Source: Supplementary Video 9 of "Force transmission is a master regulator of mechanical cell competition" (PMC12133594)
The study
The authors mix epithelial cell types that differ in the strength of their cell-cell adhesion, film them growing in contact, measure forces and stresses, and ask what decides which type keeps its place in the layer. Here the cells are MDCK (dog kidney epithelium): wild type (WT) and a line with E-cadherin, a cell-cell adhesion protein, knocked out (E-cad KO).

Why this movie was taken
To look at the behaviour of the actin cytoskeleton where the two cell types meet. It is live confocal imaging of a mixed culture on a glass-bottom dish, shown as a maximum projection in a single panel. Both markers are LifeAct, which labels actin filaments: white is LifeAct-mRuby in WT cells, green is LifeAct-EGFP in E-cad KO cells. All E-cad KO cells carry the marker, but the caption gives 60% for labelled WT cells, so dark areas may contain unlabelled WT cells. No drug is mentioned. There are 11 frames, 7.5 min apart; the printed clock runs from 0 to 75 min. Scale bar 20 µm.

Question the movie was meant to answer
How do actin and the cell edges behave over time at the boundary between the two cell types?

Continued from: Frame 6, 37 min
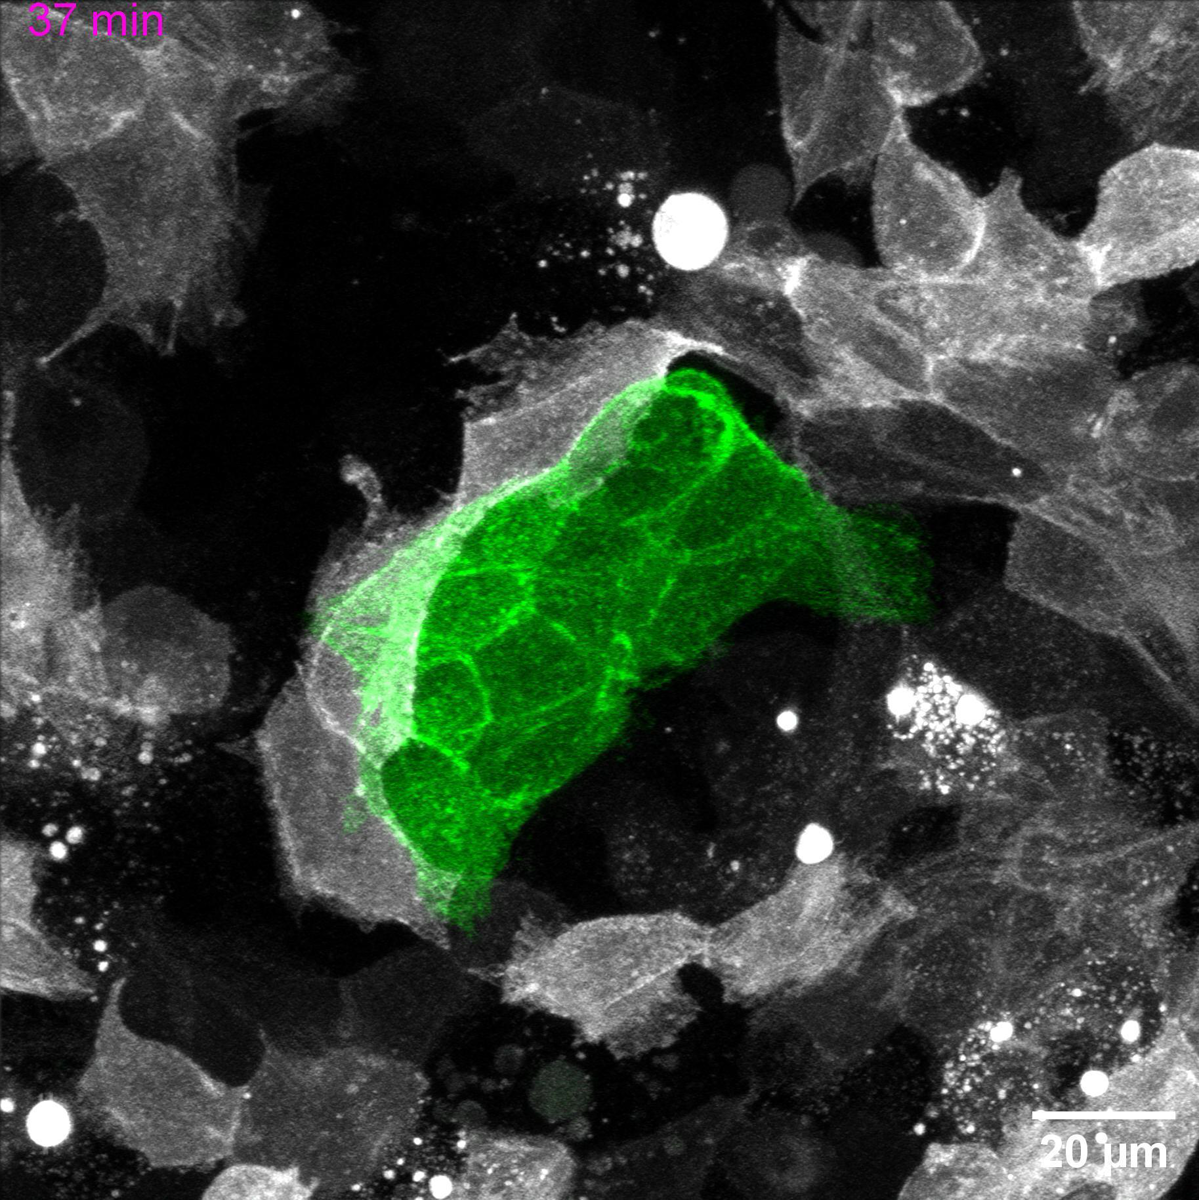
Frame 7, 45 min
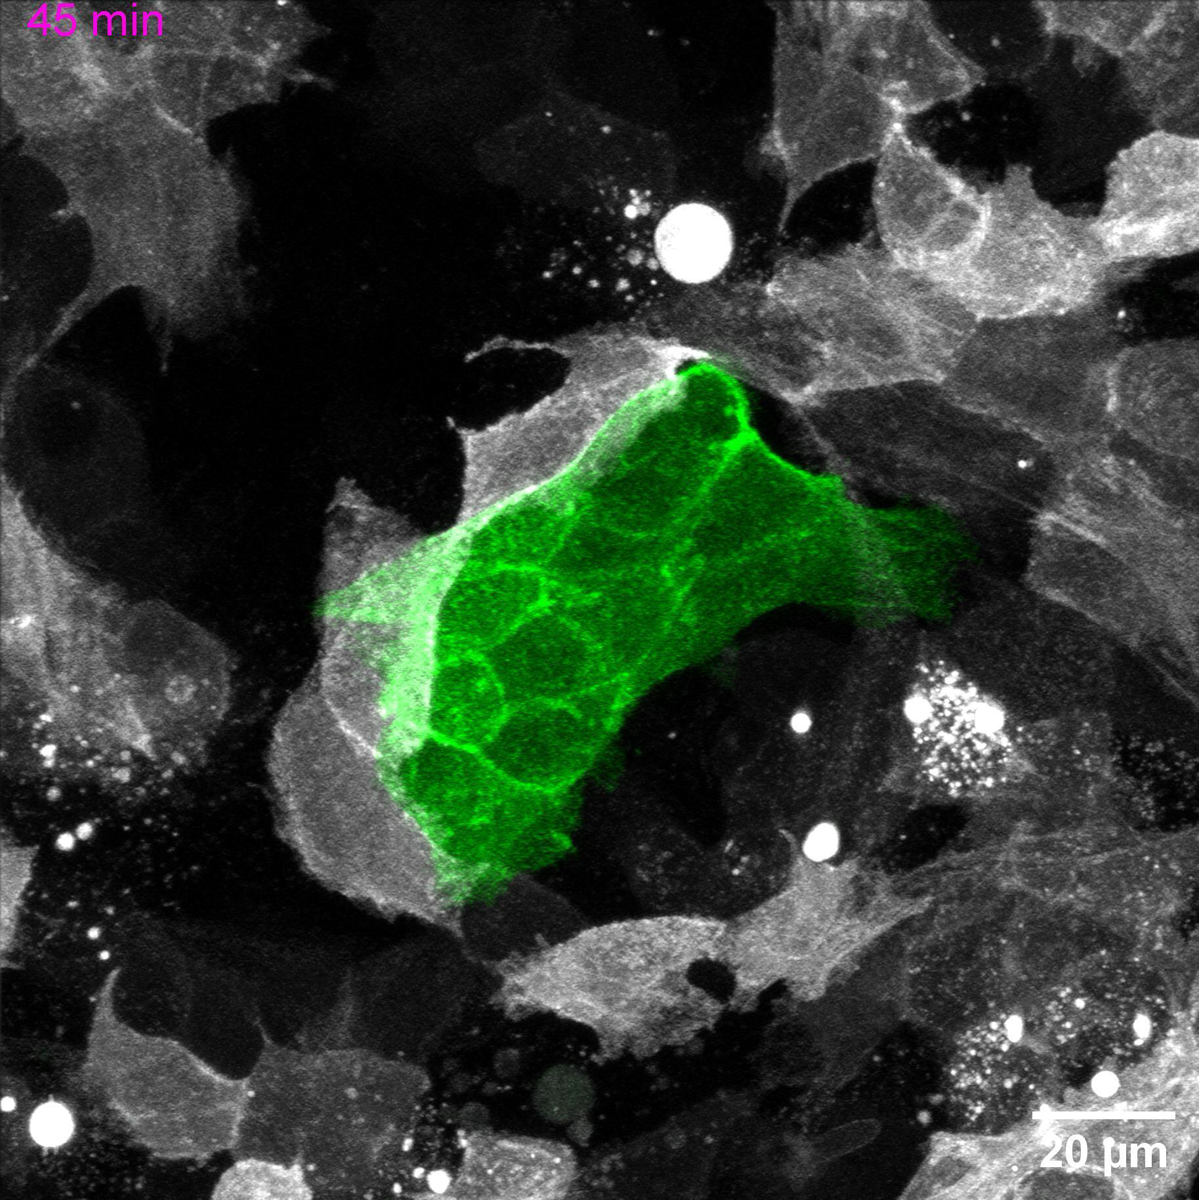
The KO cells are redistributing protrusion rather than pushing the whole boundary outward. The lowest KO cell drew in its tail by about 3 µm yet spread several micrometres sideways across the concave flank, probably by polymerising branched actin at a new front. The end fan's upper corner advanced about 3–4 µm or more beyond the shared shift, narrowing its gap from a WT cell, while its lower edge barely moved. On the enclosed flank KO cells gave ground: fringe just below the pointed corner drew in 3–5 µm while the corner held, and the ragged fringe over the lower WT cell withdrew, so that crossing was transient.

At the rounded end, the KO cells' smooth double arc became a small dome and an inward-curving edge meeting at a bright actin node on a KO–KO contact. That shape suggests actomyosin pulling the edge between anchored points, though recoil was not tested. The slit closed partly near the WT strand but stayed open at the shoulder.

WT overlap on the upper flank narrowed, weakening the idea of steady WT encroachment there. WT cells rebuilt a lobe from the thin stalk, while a hole opened in the WT margin above.

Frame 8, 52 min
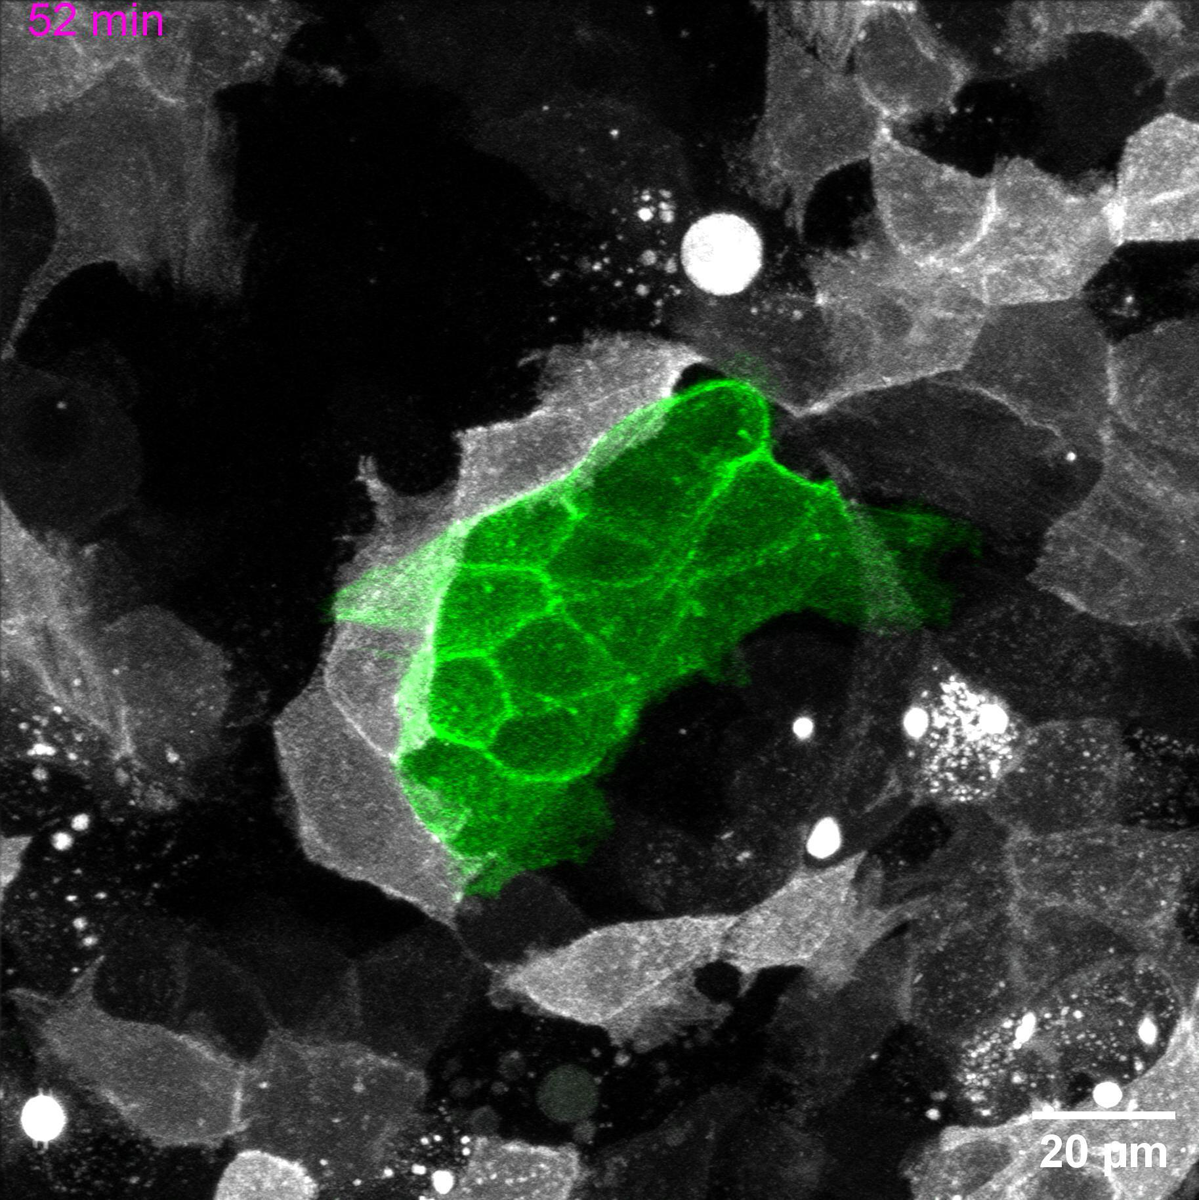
The KO cells keep an intact, smooth edge at the rounded end while each protrusion runs its own cycle. The lowest KO cell spread another 3–4 µm onto the concave flank, its lower tip nearly fixed, so the sideways front seen at 45 min was sustained. The end fan split instead: its streaked upper lobe held its reach, but the middle pulled back into a notch, probably as adhesions failed there and survived on either side.

On the enclosed flank, overlap is changing hands. KO fringe below the pointed corner withdrew by up to 8–9 µm while the corner held again, leaving the KO edge closer to the WT cells' smooth actin line. The lower WT cell, in turn, sent a clear tongue about 5–6 µm onto the lowest KO cell; whether it runs over or under is not resolved.

At the rounded end, the actin node and inward-curving edge persist, supporting anchored tension. The dome broadened and sent a faint new KO fringe over WT territory, even as its gap from the WT strand reopened.

WT cells lost the strand closing their marginal hole, and the rebuilt lobe thinned back to a stalk. Beyond the rounded end, WT bundles faded while cell contacts became crisper and more arched, suggesting actin shifted toward junctions, though a focus change could contribute.

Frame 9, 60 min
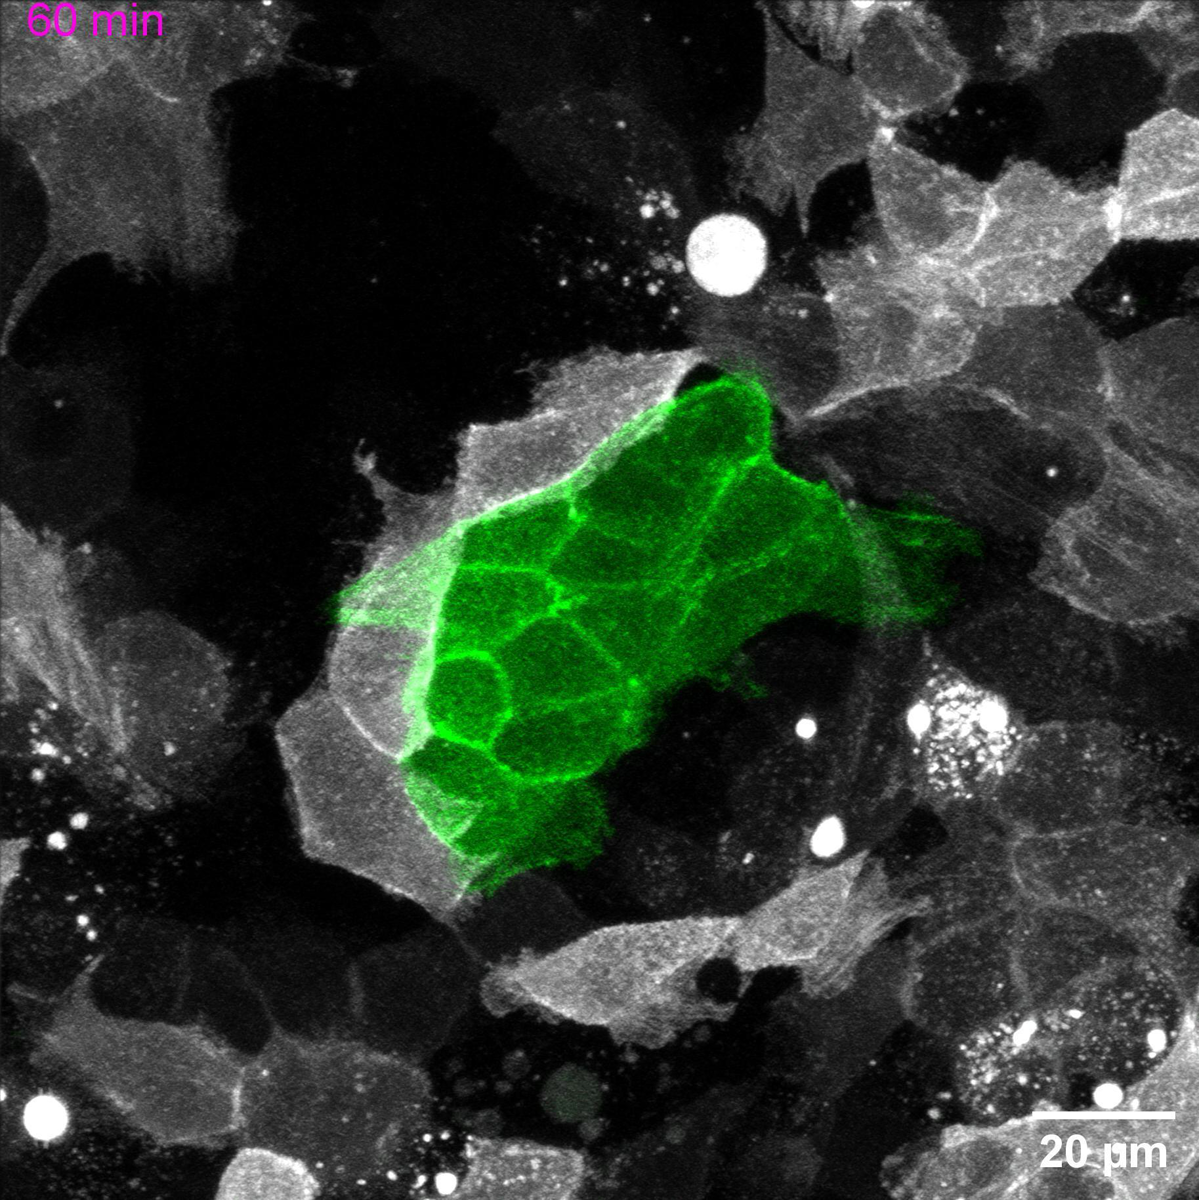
The KO cells are holding their edge while protrusion passes to new sites. A small frayed KO tongue on the concave flank lengthened about 2 µm beyond the shared shift, probably by local actin branching, whereas the lowest cell's sideways front nearly stalled. In the end fan, the upper lobe kept its reach as its actin sharpened into a rib, consistent with bundling along a still-attached edge; the lower corner drew back slightly.

The enclosed flank moved little, and its pointed corner held. WT cells drew in along the upper flank, where their overlap narrowed again, but gained at the lower end: the tongue on the lowest KO cell was sustained and lengthened by about 2 µm. WT overlap is therefore reversible at one site and growing at another, which fits separate local protrusions rather than a shift of the whole boundary.

The KO dome line and node dimmed by roughly 15% but kept their shape, so the edge did not fail. WT contacts beyond the end held about the same contrast, so I cannot tell whether the KO dimming is actin loss or a small focus change.

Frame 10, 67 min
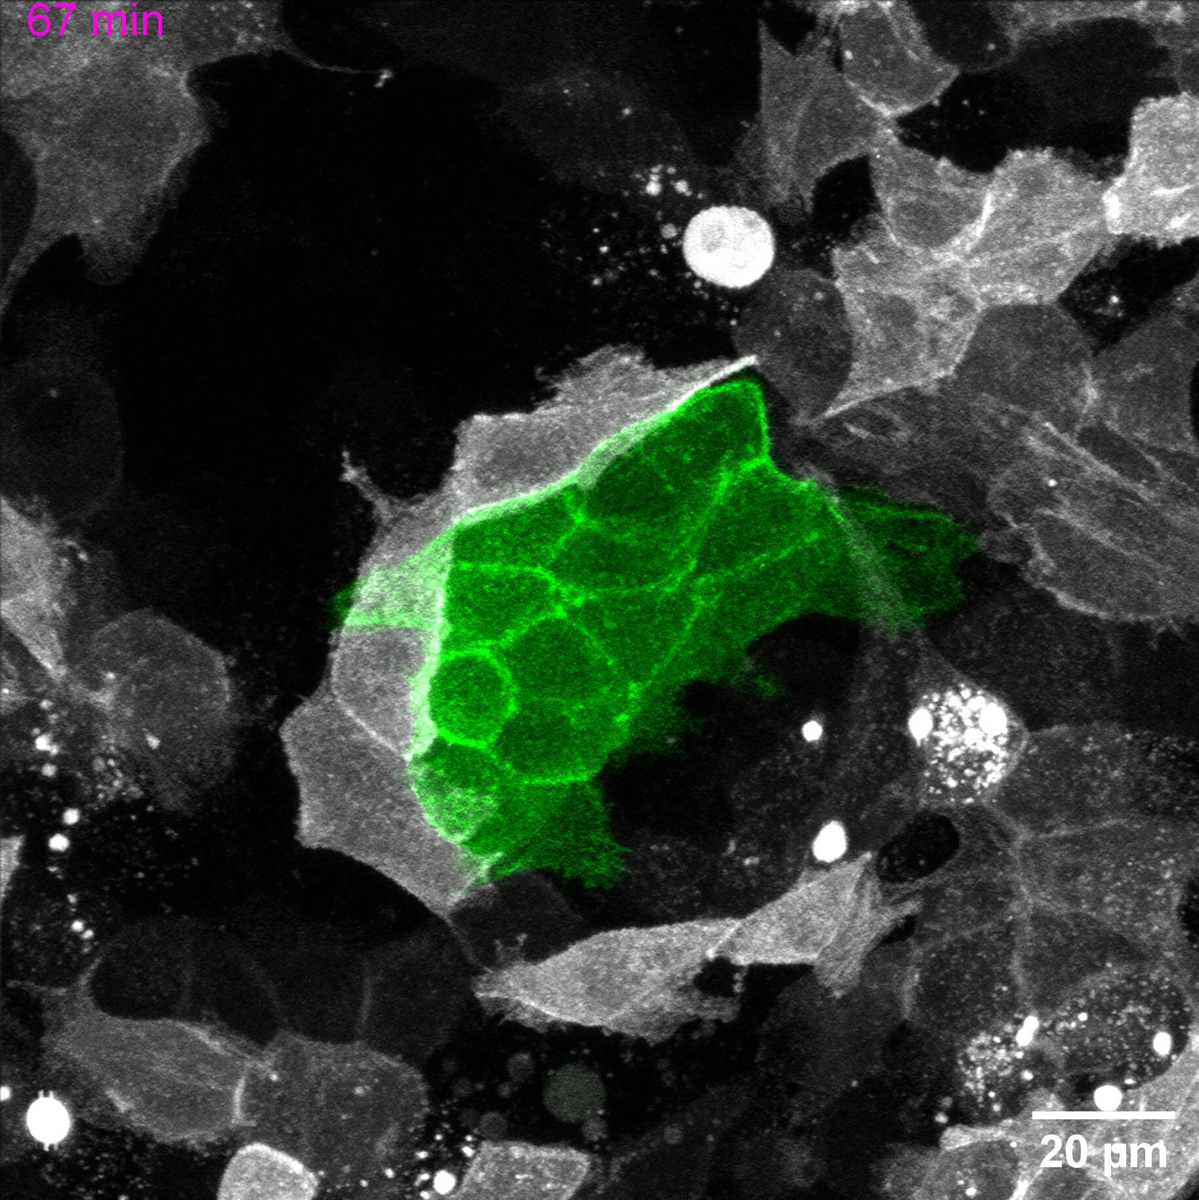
At the rounded end, KO cells probably tightened their edge: the dome became a sharp, straight-sided corner and its faint KO fringe withdrew. Actomyosin pulling between anchored points would explain this, though tension was not measured. The WT neighbour extended its bright actin strand about 6–7 µm along and past this corner, narrowing the gap to a slit. WT cells can thus re-approach the KO edge, although the slit leaves adhesion there doubtful. The dim WT cell beyond became rounder and pulled in its near margin.

WT cells also gained at the island's lower end, where the tongue on the lowest KO cell lengthened by about 3 µm. That KO cell meanwhile resumed protrusion on its far side, with a spiky corner advancing a few micrometres, so it is overlapped at one edge while spreading at another. The enclosed flank's pointed corner held.

The KO end fan refilled its middle notch, so that retraction was reversible. Its leading tip hardly moved; a WT cell ahead sent a ruffled margin several micrometres toward it, nearly closing the space, so this meeting was mostly WT-driven.

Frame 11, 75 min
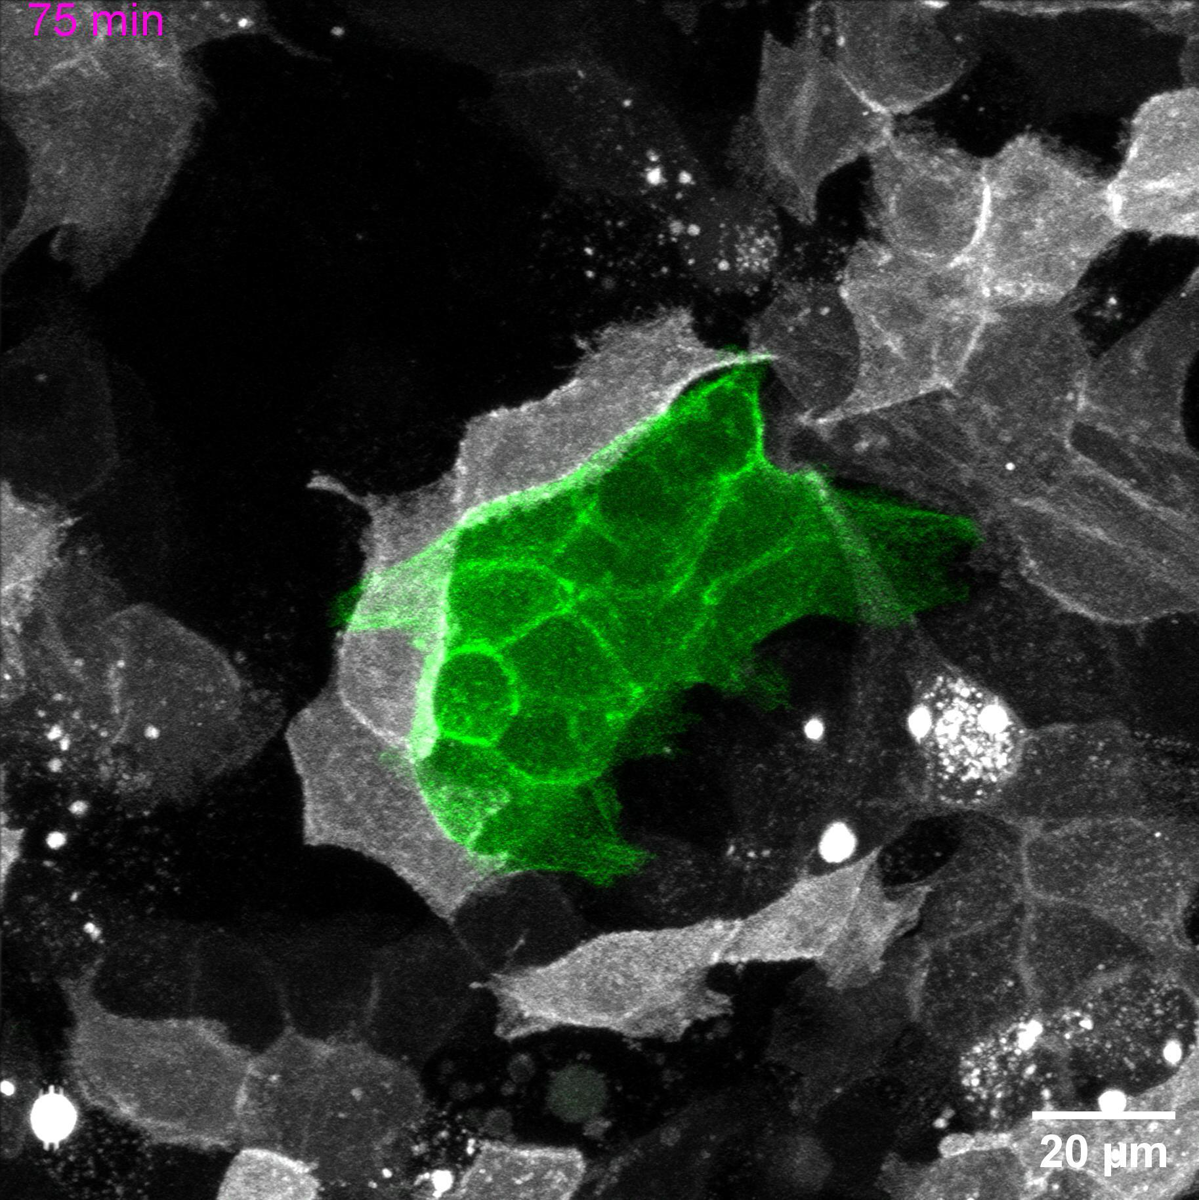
KO and WT cells each keep a smooth, probably contractile edge here, but the two edges are weakly joined. At the rounded end, the WT actin strand bowed away and opened a crescent-shaped gap along the KO edge. The KO corner narrowed to a point still touching the strand, and faint KO fringe reappeared across it, so the withdrawal at 67 min was reversible. Opposing contractility with sparse heterotypic adhesion would explain this, though a focus change could sharpen the gap.

Beside the gap, the WT sheet pushed its free margin out about 4–5 µm, and the WT tongue on the lowest KO cell held its gain at roughly 12 µm. The lowest KO cell's corner gained another 2–3 µm; the end fan held its upper tip but notched again below. The pointed corner on the enclosed flank held.

The bright sphere beyond the rounded end collapsed, leaving a dim body with granules, so it probably lysed. It was a separate body from the first frame, so its end does not explain how the compact WT cell was lost.

Across 75 min, protrusions cycled on both sides while the island stayed cohesive. KO fringe under or over WT cells shrank and WT overlap grew at the lower end, but neither type clearly displaced the other.

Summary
Both cell types keep a smooth actin edge at this boundary and send thin protrusions past it. Along the enclosed flank the smooth line belongs mainly to the WT cells, whose LifeAct is concentrated at the edge facing the island; at the rounded end the E-cad KO cells carry a line of their own. Both are probably tensed by myosin II. KO contacts and the WT line stayed continuous throughout.

KO fringe overlapped WT cells along most of the enclosed flank at 0 min. It spread locally by 7–15 min, reorganised at 22 min, withdrew mainly at 45–52 min and ended as a persistent pointed corner; below that corner it narrowed from about 11 to 3 µm. KO protrusion shifted elsewhere, to the end fan (growing from 15 min, split at 52 min, partly refilled at 67 min) and the lowest cell, which drew back until 30 min and spread again from 45 min. WT cells withdrew their outer sheet by 22 min and pushed a sheet onto the upper island that peaked at 37 min and narrowed. From 52 min a second WT tongue grew to about 12 µm across the lowest KO cell.

At the rounded end, the two edges separated and re-approached: a slit at 22–37 min, near contact at 67 min and a crescent gap at 75 min. Neither population clearly displaced the other.

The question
The movie answers this partly. WT cells hold a bundled actin line facing the island (0, 22 and 60 min), while KO cells send ragged lamellipodial fringe past it. Total overlap fell by about a quarter to a third, mostly by KO withdrawal, so the border became closer-fitting on that flank (compare 0 and 75 min). WT margins ruffled, retracted and regrew, and gaps at the rounded end (37 and 75 min) suggest weak adhesion between the types.

The movie does not show tension, myosin, adhesion or which cell lies underneath. Where both markers are bright the image saturates, so a KO share of the flank line cannot be excluded. Unlabelled WT cells, focus changes, uneven shared movement and a single island over 75 min prevent deciding which type would win. In a longer movie of this pair from the same study, rounded bodies accumulate on the KO side over about 9 h; no KO cell visibly leaves here.

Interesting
1. A dim WT cell already overlaps the KO end fan at 0 min, and it shows as a faint band across the fan to 75 min. Dim WT cells also occupy part of the concave area, so dark territory is not simply open substrate. I am sure of overlap in projection, but not of its order. Label every WT cell and examine z-sections with a paxillin marker.

2. The WT line may be a supracellular cable that confines the island, while thin lamellae from both types pass it. I am sure that the line carries WT actin and unsure that it is under tension. Image myosin in each type separately, cut the line by laser, and compare recoil with WT–WT and KO–KO contacts.

3. A WT cell beyond the rounded end compacted by 22 min and was gone at 37 min, probably lost from the layer. A separate sphere beside it, present from the start, collapsed to a granular remnant at 75 min and probably lysed. A link of either to KO contact is unproven. Use caspase and nuclear reporters, and compare loss rates near to and far from KO islands.

